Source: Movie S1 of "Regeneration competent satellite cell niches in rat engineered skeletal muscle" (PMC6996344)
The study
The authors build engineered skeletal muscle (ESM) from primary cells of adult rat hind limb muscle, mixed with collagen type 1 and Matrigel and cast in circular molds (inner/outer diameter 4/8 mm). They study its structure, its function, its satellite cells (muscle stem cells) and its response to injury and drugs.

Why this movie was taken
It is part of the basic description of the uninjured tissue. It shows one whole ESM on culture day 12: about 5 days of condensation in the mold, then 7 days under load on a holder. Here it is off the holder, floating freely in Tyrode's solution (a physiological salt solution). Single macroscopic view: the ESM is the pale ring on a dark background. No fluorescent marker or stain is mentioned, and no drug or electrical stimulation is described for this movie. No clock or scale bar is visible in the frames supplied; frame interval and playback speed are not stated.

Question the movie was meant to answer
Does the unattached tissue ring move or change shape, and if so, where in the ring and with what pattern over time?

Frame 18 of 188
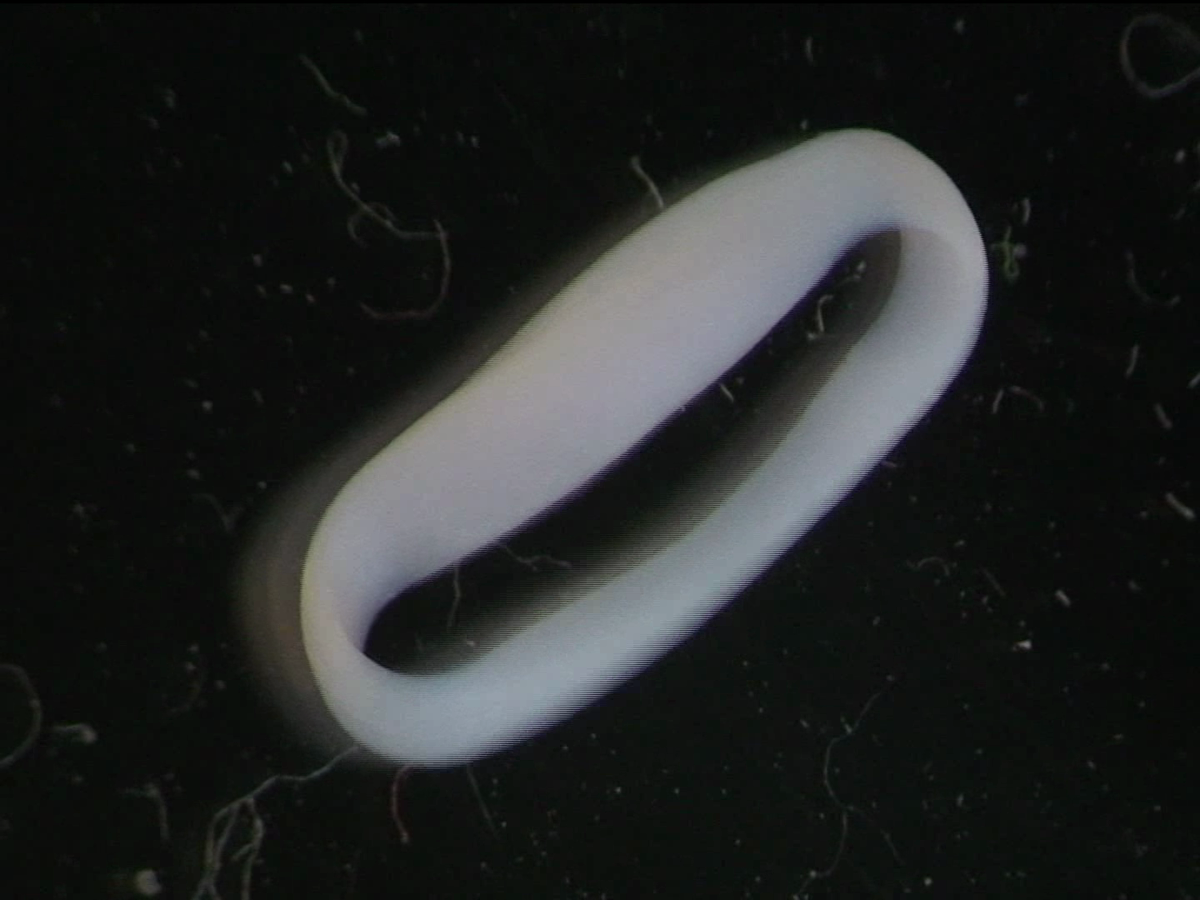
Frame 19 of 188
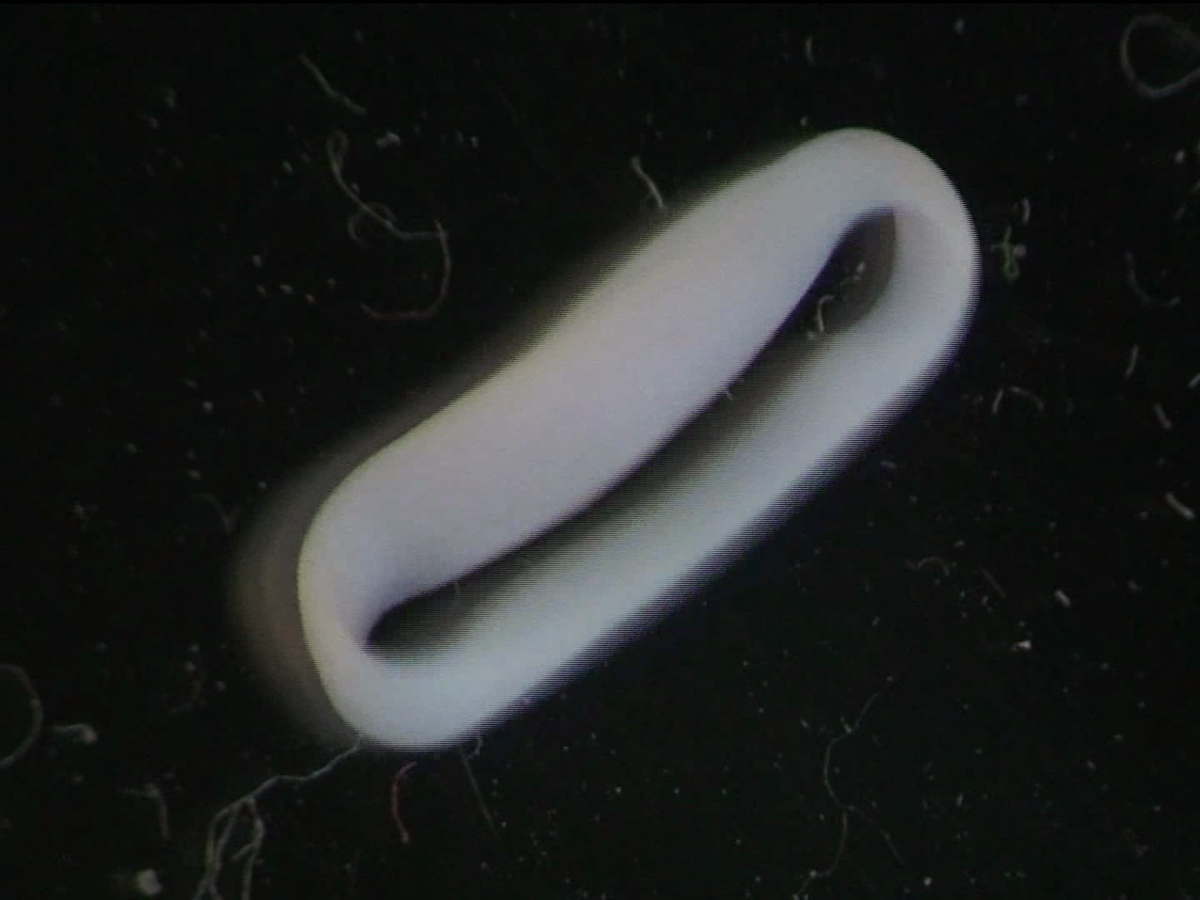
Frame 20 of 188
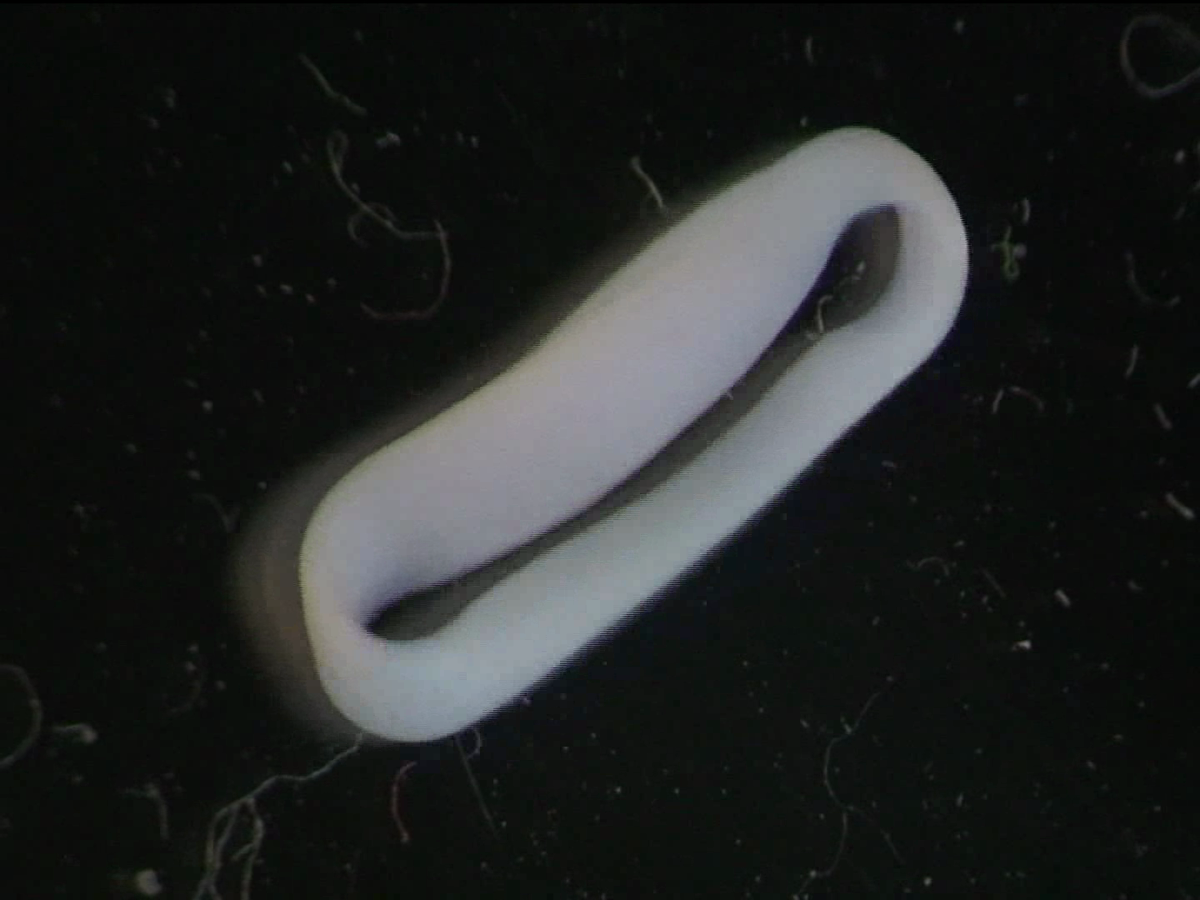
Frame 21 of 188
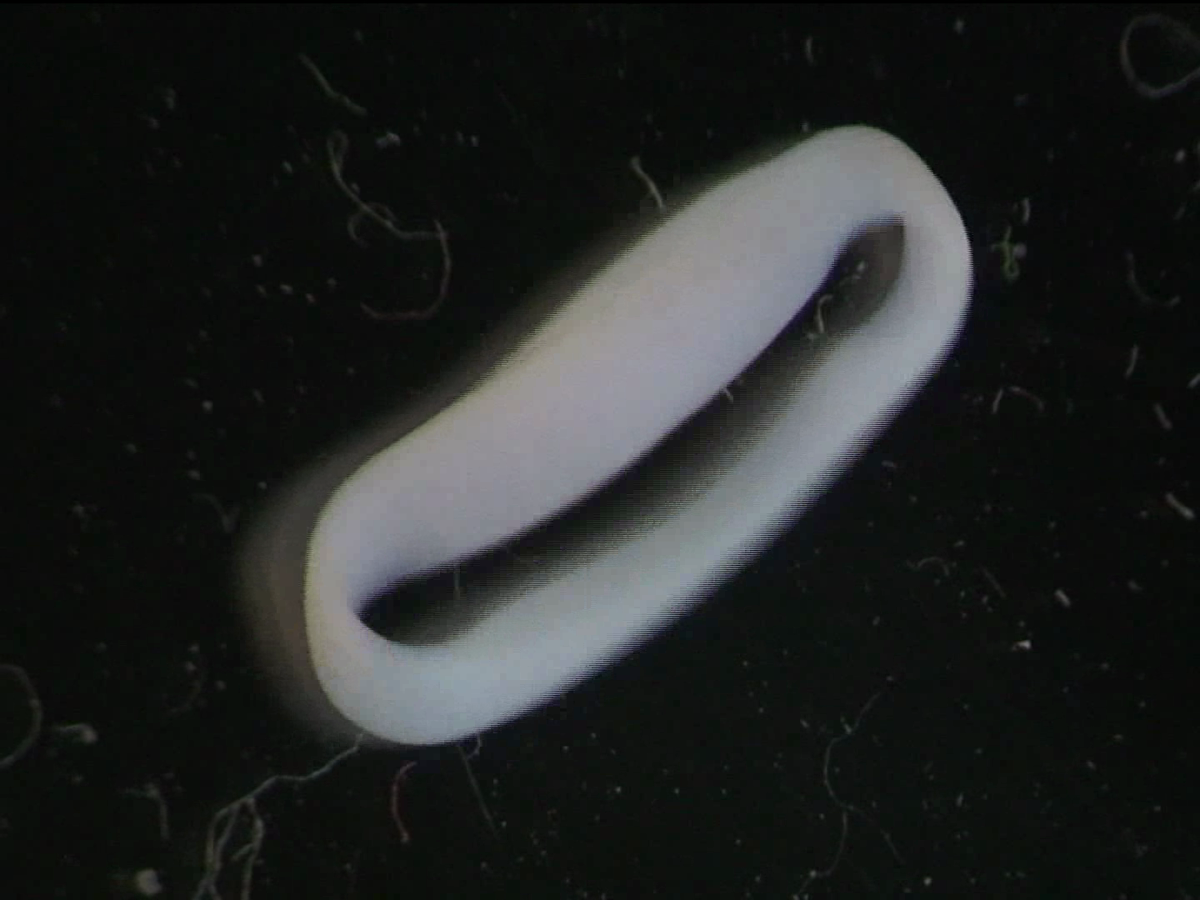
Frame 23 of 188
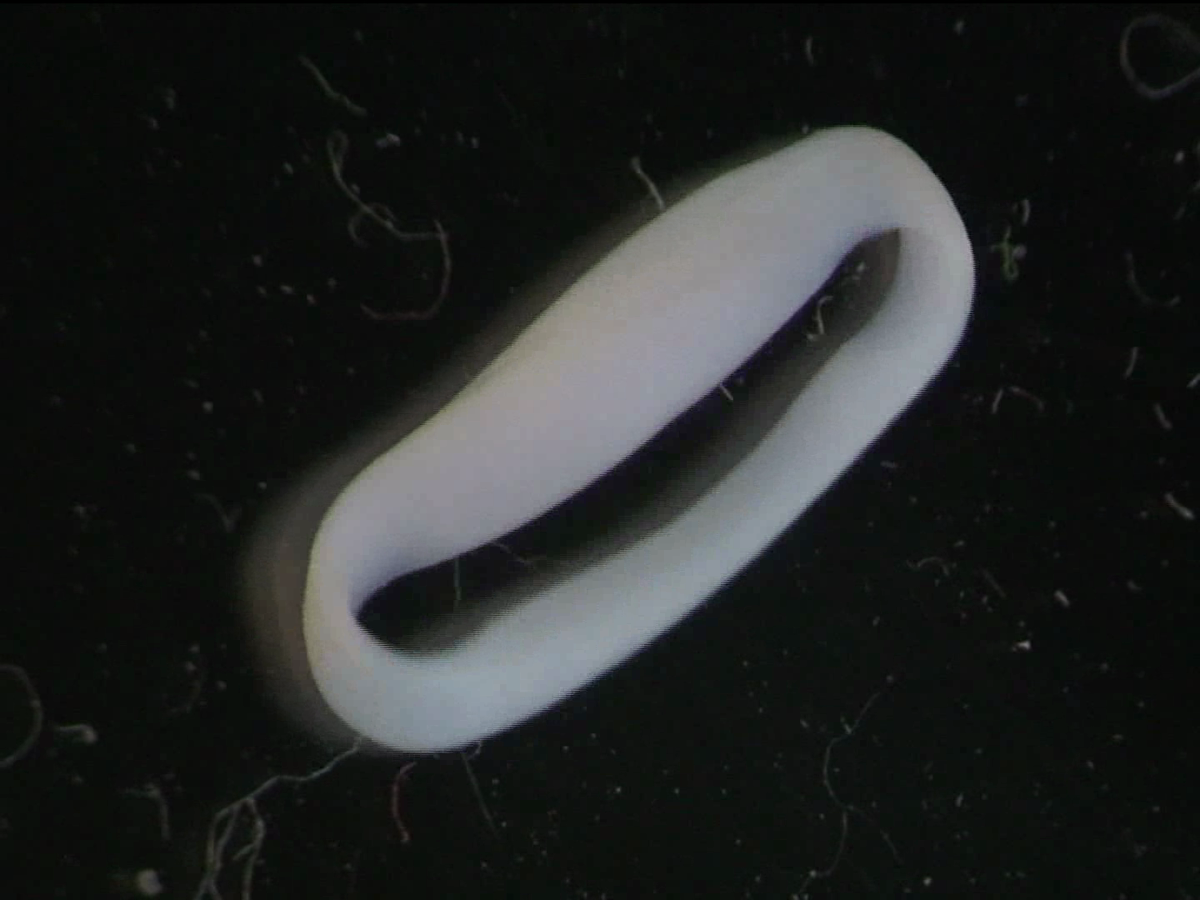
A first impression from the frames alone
The ring may step sideways with each contraction episode instead of returning to the same place. Seen: the debris stays fixed while the relaxed ring sits in a new place after each episode. From frame 17 to frame 49 the dip end and lower edge of the narrow arm shift slightly toward the broad-arm side. From frame 169 to frames 179-182 they shift further the same way. A forked fiber hidden under the narrow arm at frame 169 stays exposed at frames 179 and 182, and a speck at the broad arm's inner edge ends up well inside the opening, so both arms have moved in the same sense. By eye the shift is about 1% of ring length after the single closure and about 1-2% more after the double closure. After the first episode the slow creep continued this way instead of reversing. The notes called the first shift drift. Inference: the order of shape changes (arms close, arms reopen, ends lengthen last) is non-reciprocal. With unequal arms and drag or friction at the dish, it could turn each contraction into net movement, a simple unintended crawler.

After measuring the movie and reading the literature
Loose muscle ring rests elsewhere after each twitch
A lab-grown ring of rat muscle lying loose in salt solution came to rest about 1% of its length farther to one side, and turned by about one degree, after both complete bouts of spontaneous contraction in the movie, but the liquid around it may also be drifting roughly that way, so what sets the direction is unknown.

What cannot be tested comes first: the ring was never turned in the dish, contraction was never blocked, and there is one ring with two complete episodes. The movie shows that the ring moves; it cannot show what sets the direction.

A loose muscle ring need not relax back to where it started, and in 2 of 2 complete episodes this one does not. The check needed care, because the debris is not fixed early on: the image is about 0.5% larger at frames 1-16 and settles by about frame 30, as in a focus or zoom event. After registration to the debris the displacement remains. Rigid fits carry the relaxed outline 11.3 px toward the broad arm with a 0.95 degree turn after the single closure, and 9.7 px with a 1.00 degree turn after the double closure, on an 854 px ring. Equal spans in the quiet interval never exceed 0.95 px, and planted motion is recovered.

Several results weaken the stepping picture. Step 2 is partly incomplete reopening: the broad arm moves about 8 px, the narrow arm about 11. Much of step 1 is a slow leftward glide after reopening rather than a step. The doublet moves the ring no further than one twitch. The pre-contraction baseline is six live frames. Most important, one loose speck drifts steadily up and left through the quiet interval, 36 degrees above leftward, between the two total step directions of 29 and 53 degrees. If it marks bath flow, a ring held at the dish and freed by each twitch would slip the same way.

Flow at the speck's speed is not enough by itself. The fast parts of the two episodes run at 0.6-0.9 px per frame against 0.13 for the speck, agree in direction to 3 degrees, and point toward the broad arm. I therefore infer that contraction supplies the push (about 88%), but put the ring's own lopsidedness as the source of direction at only about 45%. Friction against the dish and recoil against the liquid are not separated. The non-reciprocal-stroke argument is untested and, at millimetre scale, probably unnecessary (inference).

The paper reports spontaneous contraction, not displacement, and its other movie is a stained z-stack. Asymmetric muscle machines that walk are established; the remainder is one bare ring moving without stimulation. Deciding test: rotate the ring, seed the bath with tracer particles, and record a contraction-blocked ring.

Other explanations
1. Bath or dish bias (flow, slope), with contraction merely freeing or unsticking a resting ring: ~42% as the source of direction. For: one loose speck drifts up-left at a steady 0.13 px/frame through the quiet interval while the ring is almost still (late drift 0.011 px/frame), as if the ring were held and then released downstream; glide nearly leftward. Against: fast steps are 5-7 times quicker than the speck; the speck shows no clear surge at either episode (f169-182: about 2 px; part of the background is frozen by compression then); one speck only, at unknown height.
2. Camera, focus or codec artefact: <3%. A real 0.5% scale change overlaps episode 1 and background blocks are partly frozen in fast motion, but step 2 occurs with debris stable and persists afterwards.
3. Tilt or sinking viewed obliquely: ~7% as main cause. The haze beside the ring moves with the edge by roughly 75-100%, but the gap does shrink by 0-3 px per episode, so some tilt or sinking is possible.
4. Changed resting shape: excluded as main cause (mismatch falls 97-99.5%); incomplete reopening inflates step 2 by up to ~3 px at the narrow arm.
5. Later return: not excluded for step 2; step 1 did not return in ~140 frames.
6. Dish touched at each episode: ~2%; debris steady.

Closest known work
Nearest: PMC9417571 (opened, passages): skeletal-muscle biobots built asymmetric, one leg shorter, so stimulation gives net walking, up to 13 mm/min. Same: asymmetric muscle body, net displacement from contraction. Differs: skeleton, design, light stimulation, far faster. What is left as new: net displacement of a bare, unstimulated ring, in one ring and two episodes, with direction unexplained.
Others: PMC13658790 (opened, passages): muscle-hydrogel actuators jump and swim on stimulation; ring-shaped muscles on skeletons crawl. PMC5476614 (opened, passages): untethered bio-bots under applied signals; spontaneous contraction of strips. PMC6444989 (opened, passages): muscle rings twitch spontaneously, 4-10 um local displacement per twitch; no net travel in passages read. PMC4337710 (opened, passages): spontaneously contracting human myobundles on frames in free-floating culture; no travel in passages read. PMC4241991 (abstract opening only): reciprocal swimming and the scallop theorem. Ten title/abstract searches found no tracked bare skeletal muscle ring.

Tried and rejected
Raw centroid against fixed pixels for f1-30: rejected, debris itself moves up to ~4 px. Tissue texture matching: matches slide along smooth edges. Threshold 140: breaks the first mask. Scaling with number of twitches: not supported. Haze as a fixed reference: it moves with the ring. Search for more drifting particles as flow tracers: only one speck gave a full track (26 of 26 sampled times); the next best candidate had 10 of 26 and was not used. First registration script failed on an unsupported option.

